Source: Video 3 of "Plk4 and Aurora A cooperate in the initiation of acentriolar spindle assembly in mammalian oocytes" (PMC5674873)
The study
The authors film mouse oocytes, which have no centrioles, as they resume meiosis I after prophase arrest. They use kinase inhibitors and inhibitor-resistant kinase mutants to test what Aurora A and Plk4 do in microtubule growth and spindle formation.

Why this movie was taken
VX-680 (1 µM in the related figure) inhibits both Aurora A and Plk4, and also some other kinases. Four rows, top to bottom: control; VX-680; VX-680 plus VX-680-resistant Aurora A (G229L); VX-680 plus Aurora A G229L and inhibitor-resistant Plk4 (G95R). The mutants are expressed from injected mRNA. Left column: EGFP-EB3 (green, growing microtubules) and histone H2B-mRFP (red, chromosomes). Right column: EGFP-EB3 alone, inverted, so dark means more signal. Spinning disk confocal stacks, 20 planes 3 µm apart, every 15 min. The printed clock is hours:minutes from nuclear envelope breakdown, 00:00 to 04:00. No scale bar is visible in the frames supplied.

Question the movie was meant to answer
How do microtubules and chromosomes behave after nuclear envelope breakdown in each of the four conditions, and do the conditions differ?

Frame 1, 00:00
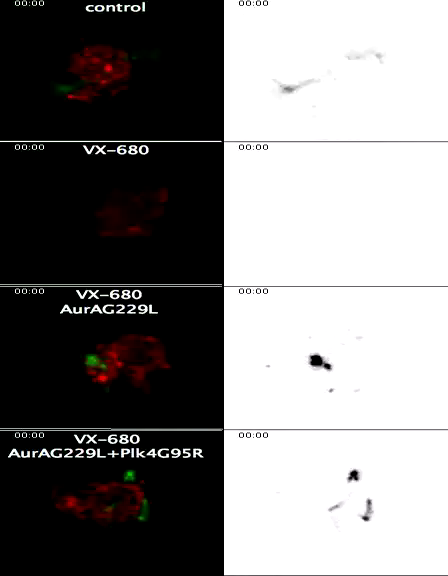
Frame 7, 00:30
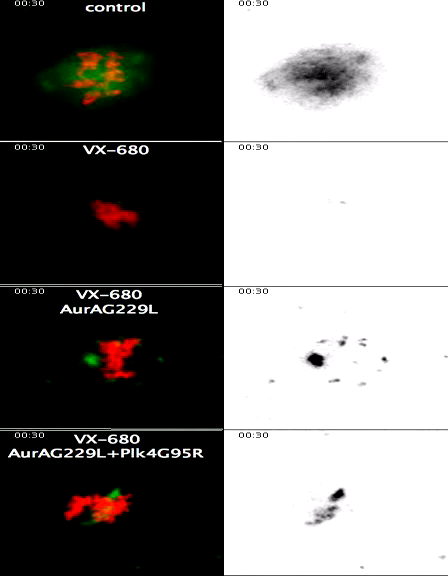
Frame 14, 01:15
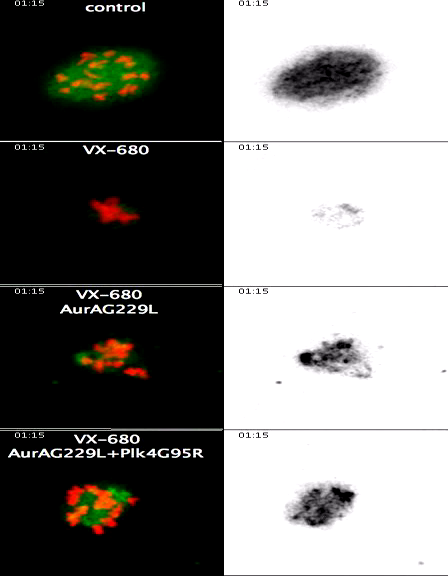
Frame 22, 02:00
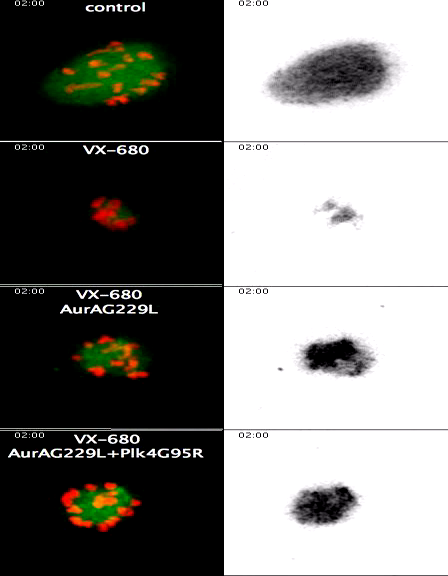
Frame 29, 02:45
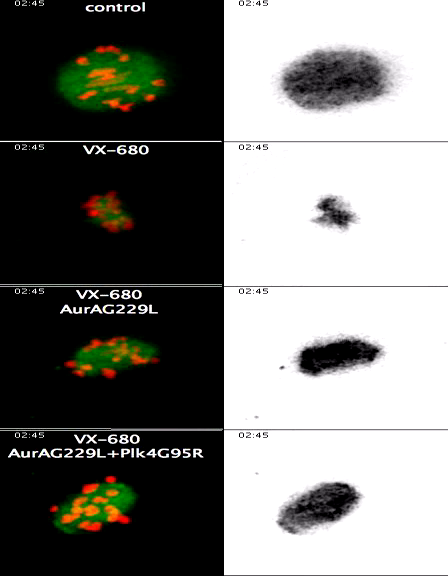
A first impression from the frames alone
Restored Aurora A recovers MTOC-like focal growth at once, but not the early burst of growth around the chromosomes. Frames: at 00:00 both rescued oocytes have EB3 foci denser than the control patches. Control then fills the nuclear region with growing microtubules within one interval (00:15). Growth spreads among the chromosomes only by about 00:45 with Plk4 added and 01:00 with Aurora A alone, while the foci persist. Established: MTOCs and chromatin are separate microtubule sources, and VX-680 also inhibits other kinases, including Aurora B/C. Inference: the two sources may be separable here. Aurora A would be enough for the foci, while the prompt chromatin-side burst needs something still blocked, such as Aurora B/C, or better timed or placed Aurora A. Strong foci might also hold assembly factors away from the chromosomes. Rows may differ in display contrast and expression, and there is one oocyte per row.

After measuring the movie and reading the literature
Bright foci include tagged Aurora A; delay published
In drug-treated mouse oocytes given drug-resistant Aurora A, the bright early spots cannot be read as recovered microtubule growth because the added kinase carries the same green tag, and the slow microtubule growth around the chromosomes is already plotted in the paper.

When a mouse oocyte leaves prophase arrest, microtubules grow from organising centres (MTOCs) beside the nucleus and then fill the space around the chromosomes. The first reader saw that VX-680-treated oocytes given drug-resistant Aurora A have very bright spots at once but fill late, and proposed that Aurora A restores MTOC growth while a chromatin-side burst needs something else.

The pattern is there in 2 of 2 rescued oocytes. At breakdown their foci saturate, while the control peaks at 141 of 255. Control chromatin is 89% covered at 15 min; Aurora A alone reaches 53% at 60 min and the double rescue 59% at 45 min. This control is fast: the Video 2 control covers 4% at 15 min, but 3 of 3 controls exceed 90% by 30 min.

The interpretation fails at its first half. The test it needs, Aurora A in another colour or untagged, is absent. Figure 5 labels the channel EGFP-EB3 plus G229L-GFP, and Methods confirm the EGFP fusion. Four of four still-series oocytes with tagged kinase show a dense focus at 0:00, including one kinase-dead; two of two in 1 uM VX-680 without it do not. Kinase-dead protein does not restore growth (t50 92 min). AURKA-EGFP is independently reported at oocyte MTOCs (PMC8102010). Against a pure tag signal, EB3 alone can form compact patches, and the tagged Video 2 oocyte lacks dense foci at 00:00. Foci brightness is thus uninterpretable as growth; how much is kinase is untested.

The second half, delayed growth, is real but published, in 15 and 14 rescued oocytes against 44 controls (Fig. 5I,J). The authors suggest mutant limits or another VX-680-sensitive kinase. Resistant Aurora B alone did not help early growth, and a Src-family inhibitor had no effect.

The cause is inferred. With Aurora A alone, Plk4 is still inhibited, and Plk4 inhibition alone lags similarly. Adding resistant Plk4 shortens the lag (t50 62.8 to 47.9 min, control 38.7), and that mutant is itself a partial rescue. I favour incomplete replacement (about 60%). Not all fits: centrinone plus this mutant grows somewhat faster early than the double rescue.

With a more selective Aurora A inhibitor, the same mutant gives nearly normal early growth by plot (Fig. S2F), arguing against an inherently slow mutant. But Table S1 lists no significant early gain over inhibitor alone, and the inhibitor-only Video 2 oocyte already covers 73% by 30 min. Another VX-680 target remains possible; Aurora B or C added to the double rescue was not tested.

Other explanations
A. Another VX-680 target is needed for the prompt burst. For: G229L with the more selective Aurora A inhibitor gives near-control early growth by plot (Fig. S2F, about 42/130 um2 at 15/30 min against 70/138; t50 27.0 min; n=17), yet the double rescue in VX-680 falls short; the authors raise another kinase. Against: weak mutants explain it too; and Table S1 lists no significant gain over the inhibitor alone in its first two columns (p=0.99, 0.105; taken as 15 and 30 min), which fits the plot poorly. That table also lists identical p values for two different VX-680 comparisons, so it is uncertain. About 0.25.
B. Specifically Aurora B/C. Against: Aurora B G165L gives no early rescue in VX-680 (Fig. S4K, n=9) though it restores meiotic progression; the authors argue Aurora C is unlikely. Untested: Aurora B or C on top of Aurora A plus Plk4. About 0.07, part of A.
C. Foci hold factors away from chromatin, or G229L is badly timed. Against: Video 2 row 3 (1 oocyte) covers 0.81 at 15 min and 1.00 at 30; Fig. S2F. Weakening this: that oocyte starts at 0.24 and lacks dense foci at 00:00, inhibitor-only Video 2 row 2 already reaches 0.73 at 30 min, and the Fig. S2D oocyte with a very dense focus fills only gradually. So disfavoured, not excluded. About 0.1.
D. Display scaling or one slow oocyte. Scaling affects focus brightness, but the lag is a population result (n=15 and 14 against 44). About 0.05.

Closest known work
PMC5674873 (opened; source): nearest. Same oocytes, same delay plotted, other-kinase idea stated, Aurora B tested. Left as new: only the proposed split between MTOC and chromatin sources, which the tag prevents testing here.
PMC8102010 (opened, passages; nearest independent): Aurka knockout oocytes; AURKA-EGFP localises to MTOCs and poles and rescues, with chromosomes separating at wild-type-like timing; AURKB fails, AURKC rescues only partly. Differs: knockout, no VX-680, other Auroras active.
PMC6168266 (opened, passages): injected mCherry-Plk4 mRNA does not raise EB3 around chromosomes at breakdown, while overexpression during growth does. Differs: no Aurora inhibition.
PMC3937256 (opened, passages): Aurora C in alignment and attachment; no early-burst test in the passages read.
PMC11461192 (abstract only): one copy of Aurka suffices for oocyte meiosis. PMC2556383 (abstract only): TPX2 needed for oocyte spindle assembly.

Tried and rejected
Held frames: real repeats, so only distinct time points used. Display threshold as cause of the delay: log display still shows it. Foci as clean EB3 evidence: rejected by the GFP label and kinase-dead control. Sequestration by foci: disfavoured but not excluded. A check's total-intensity values for Video 1 include panel borders and were discarded; the Video 1 control's 16 bright px were not re-measured with trimmed borders. The >150 threshold also catches the control spindle after 15 min, so focus fractions are quoted only at 00:00. Kinase and EB3 in foci cannot be split; figure files were not available as pixels in the sandbox, so curve values are read by eye.

